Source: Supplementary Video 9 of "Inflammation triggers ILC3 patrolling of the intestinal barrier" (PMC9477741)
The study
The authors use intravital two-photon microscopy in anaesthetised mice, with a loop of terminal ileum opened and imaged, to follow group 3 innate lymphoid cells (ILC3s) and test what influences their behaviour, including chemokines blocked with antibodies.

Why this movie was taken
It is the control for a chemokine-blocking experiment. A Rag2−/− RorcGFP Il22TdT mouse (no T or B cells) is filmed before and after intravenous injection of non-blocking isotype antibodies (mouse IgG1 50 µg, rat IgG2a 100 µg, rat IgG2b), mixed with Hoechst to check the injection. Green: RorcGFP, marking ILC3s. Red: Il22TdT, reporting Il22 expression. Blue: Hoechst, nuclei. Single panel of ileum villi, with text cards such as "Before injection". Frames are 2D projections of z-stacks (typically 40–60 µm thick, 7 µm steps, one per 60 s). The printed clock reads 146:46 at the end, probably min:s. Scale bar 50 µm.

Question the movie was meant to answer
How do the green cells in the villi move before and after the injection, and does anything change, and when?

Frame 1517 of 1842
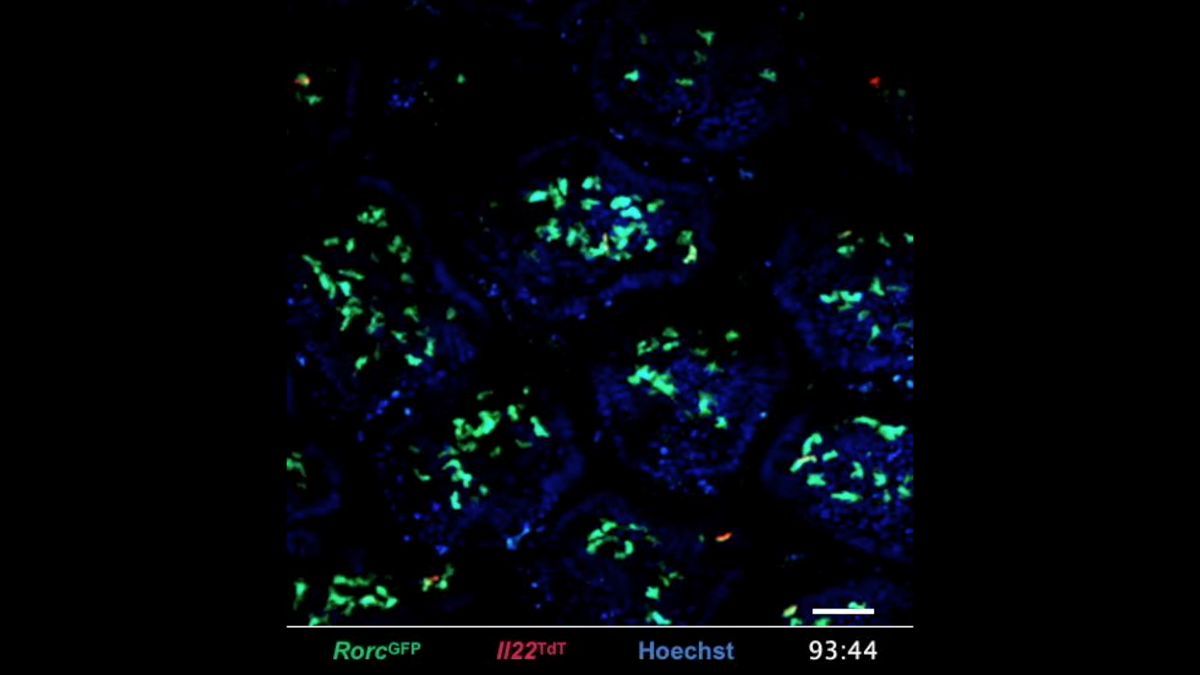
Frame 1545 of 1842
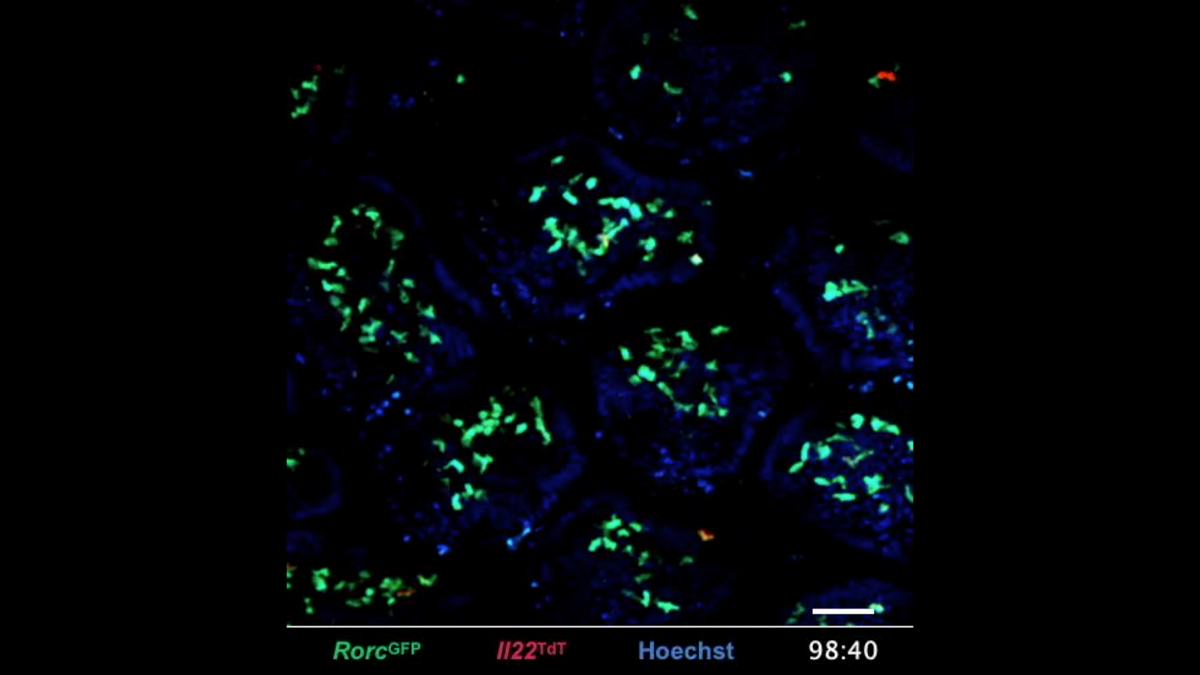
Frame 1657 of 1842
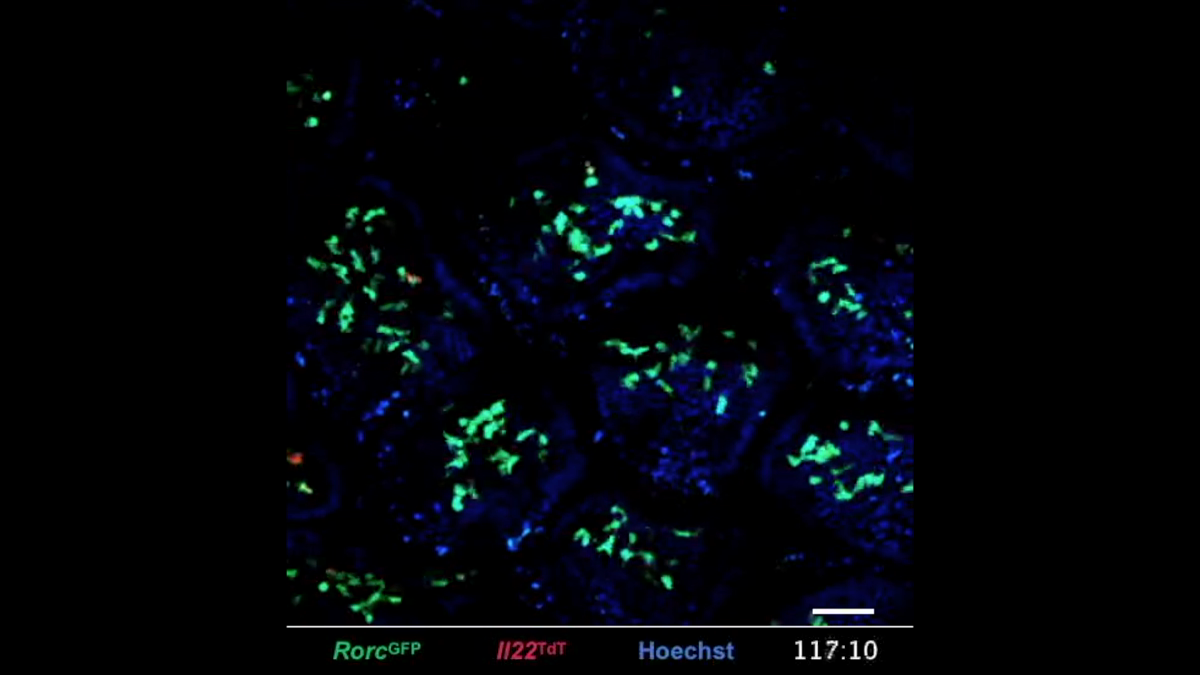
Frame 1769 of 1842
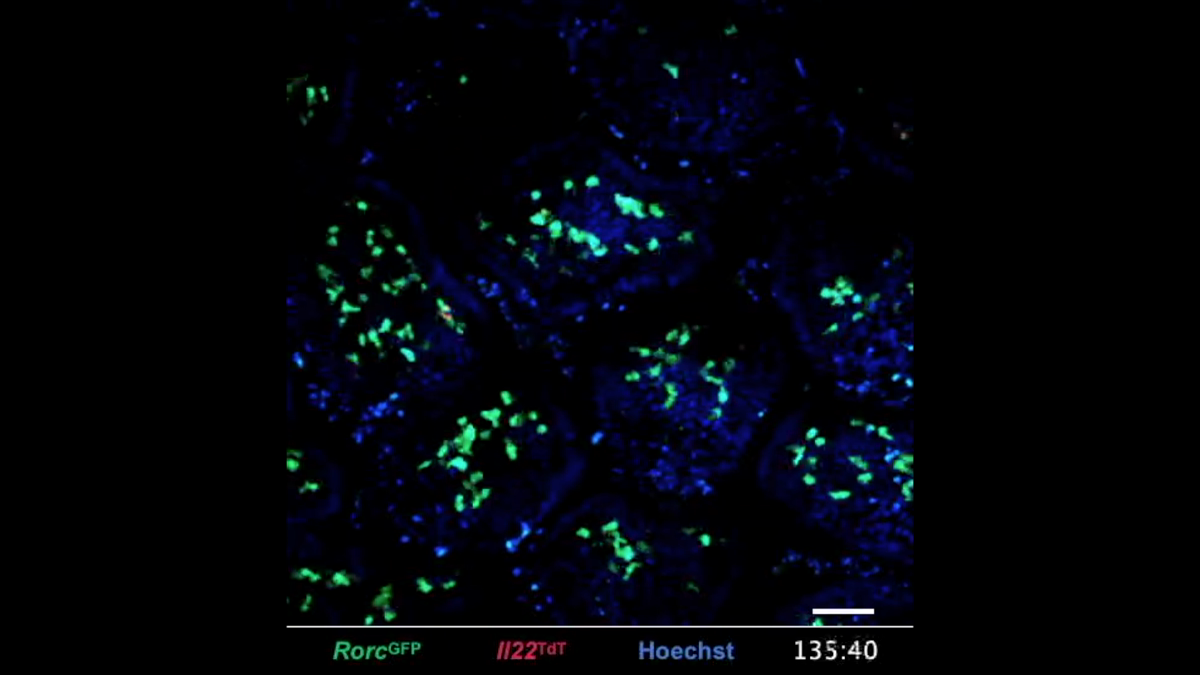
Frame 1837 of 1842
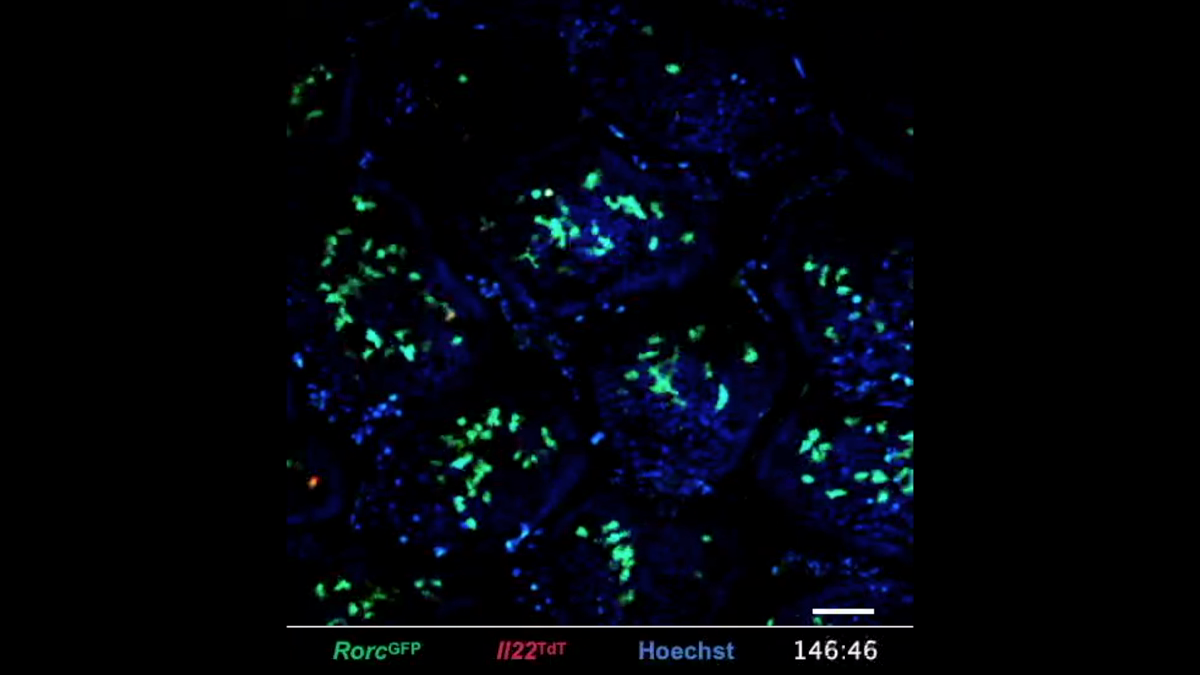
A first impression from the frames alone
Isotype-treated ILC3s slow and round up after about 90 min. Seen: the typical shift of cells that can be followed falls from about 10-11 µm in 10 min to about 5 and then 3-4 µm; several cells keep their places to the end and ILC3s become shorter and rounder, while villus borders hold still. Known: anaesthesia, light exposure, DNA-binding dyes and cooling or drying of exposed gut can all reduce leukocyte motility. Inference: this is a drift in the preparation, or a slow effect of antibody or Hoechst. It matters because late slowing in the blocking experiment cannot be credited to chemokines without subtracting it. Display settings change at 74:00, but slowing continues within the later recording.

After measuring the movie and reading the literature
Gut immune cells slow late in control movie
In one control mouse given antibodies that block nothing, gut immune cells (ILC3s) gradually stay put more over two and a half hours of filming, so part of any late slowing in the treated mice may come from the filming conditions and not from the treatment.

The deciding tests are missing: no raw stacks for 3D tracking, and no uninjected or Hoechst-only mouse filmed for as long. The cause is therefore not shown, and the slowing itself rests on one movie from one mouse.

Within that movie ILC3s do slow late, in 8 of 8 villus areas, two of them only slightly. The share of cells still in place after ten minutes, beyond chance, was 0.11-0.17 before injection, 0.08 to 0.16 in the first recording after it and 0.23 to 0.40 in the last. Linked cells moved about 7 µm in ten minutes before, 8.6-10.3 µm in the first recording and about 3.5 µm from roughly 92 minutes on. The trend survives other lags, three thresholds and a fixed number of cells. Excluding bluish cells weakens it to 0.16-0.30 and leaves seven areas of eight. A step at the 74-minute recording change may be partly display. Vertical motion is untested.

The first reading needs correcting. The start is gradual, from about 40 minutes. Its 10-11 µm reference is a faster phase after injection; against the true baseline the loss is about half. Rounding is not supported.

The measure recognises real arrest: in the four-antibody movie persistence goes from about 0.2 to 0.34 in the second quarter-hour and 0.5 in the second hour. The control at that early time is about 0.09, so the fast chemokine effect stands. By the end the control reaches 0.40, so late differences between these single movies are smaller.

The other isotype movie rises too, beginning before injection, which speaks against the antibody; its second hour is flat once bluish cells are removed. An uninjected movie stays flat for about 73 minutes and a Hoechst-pretreated one for 30, and this mouse was steady before injection. These count against simple drift but are too short to exclude it. Run-down of the preparation is my best reading, at 55 %. Oxygen and temperature are known to change leukocyte speed; the authors supplied oxygen and heat.

The paper plots pooled isotype tracks and finds no speed loss at two hours. Its bin ends at 120 minutes and its speed curves at about 60. My mean speed falls only about 20 %, which pooling could hide. The small two-hour effect of three other antibodies, shown without an isotype group, is of similar size and most exposed to this drift. That link is inference. This is an ordinary kind of imaging drift, unreported here, and a caution about two-hour data.

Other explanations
Hoechst, alone or with two-photon excitation (about 20 %). For: both isotype movies received it; the uninjected movie does not slow. Against: Video 11 begins to change before Hoechst; Video 5, given Hoechst beforehand, stays at 0.07-0.11, though for only 30 min; displacement first rose after injection here.

Display, focus or 2D projection effect (about 17 %). For: step in persistence and sharpness at 74 min; median GFP at cells 148 to 157. Against: the trend continues within one recording at constant sharpness and with a fixed number of cells. Vertical motion cannot be excluded.

Pharmacological effect of isotype antibody (about 4 %). For: timing only. Against: no expected target; the paper's pooled data show none.

Return from a transient speed-up after injection (about 4 %). For: first-hour shift is above the before-injection value (8.6-10.3 against about 7 µm; paper also plots speed up at 1 h). Against: the final shift is half the before-injection value.

Tissue becoming steadier: rejected; patch shift over 10 min does not fall in the last recording.

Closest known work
PMC9477741 (source, passages and figures opened): same movie and pooled isotype tracks; concludes little effect. Left as new: the time-resolved late decline in this movie and its possible bearing on 2 h values.

PMC6423744 (passages read): nearest known cause. T cells in marrow and tumours move slowly below 5 mmHg oxygen, and breathing 100 % oxygen restores stalled tumour-core T cells. Same: lymphocyte slowing from tissue conditions. Differs: tumour T cells with oxygen measured, no run-down over hours in gut.

PMC6718468 (passages read): local heating to 42 °C speeds neutrophils in vivo, CX3CR1 cells less clearly. Same: motility depends on tissue temperature. Differs: skin, heat cycles, other cells.

PMC10189005 (searched inside): γδ intraepithelial lymphocyte migration; returned passages hold no time-drift control.

PMC6513965 (search abstract only, not opened): anaesthesia alters microglial processes.

No paper found reporting late ILC3 slowing in isotype-treated gut; search limited to open titles and abstracts.

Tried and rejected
Rounding as a separate change: shapes stay near the before-injection range.
Sharp onset at 90 min: the rise is gradual.
Detection threshold or brighter display as the cause of the rise within the last recording: same trend at three thresholds and with the 100 brightest cells.
Tissue motion, cell loss or Hoechst bleed-through as the whole cause in this movie: rejected, though bleed-through may enlarge the rise.
Strict blue exclusion in Video 10 removed most cells; those values were discarded and unfiltered ones used.
Video 11 with blue-dominant pixels removed: image correlation higher after injection than before (0.19-0.26 against 0.06-0.10), but not rising within either hour.
A check returned nothing and a check failed; both rerun in simpler form.

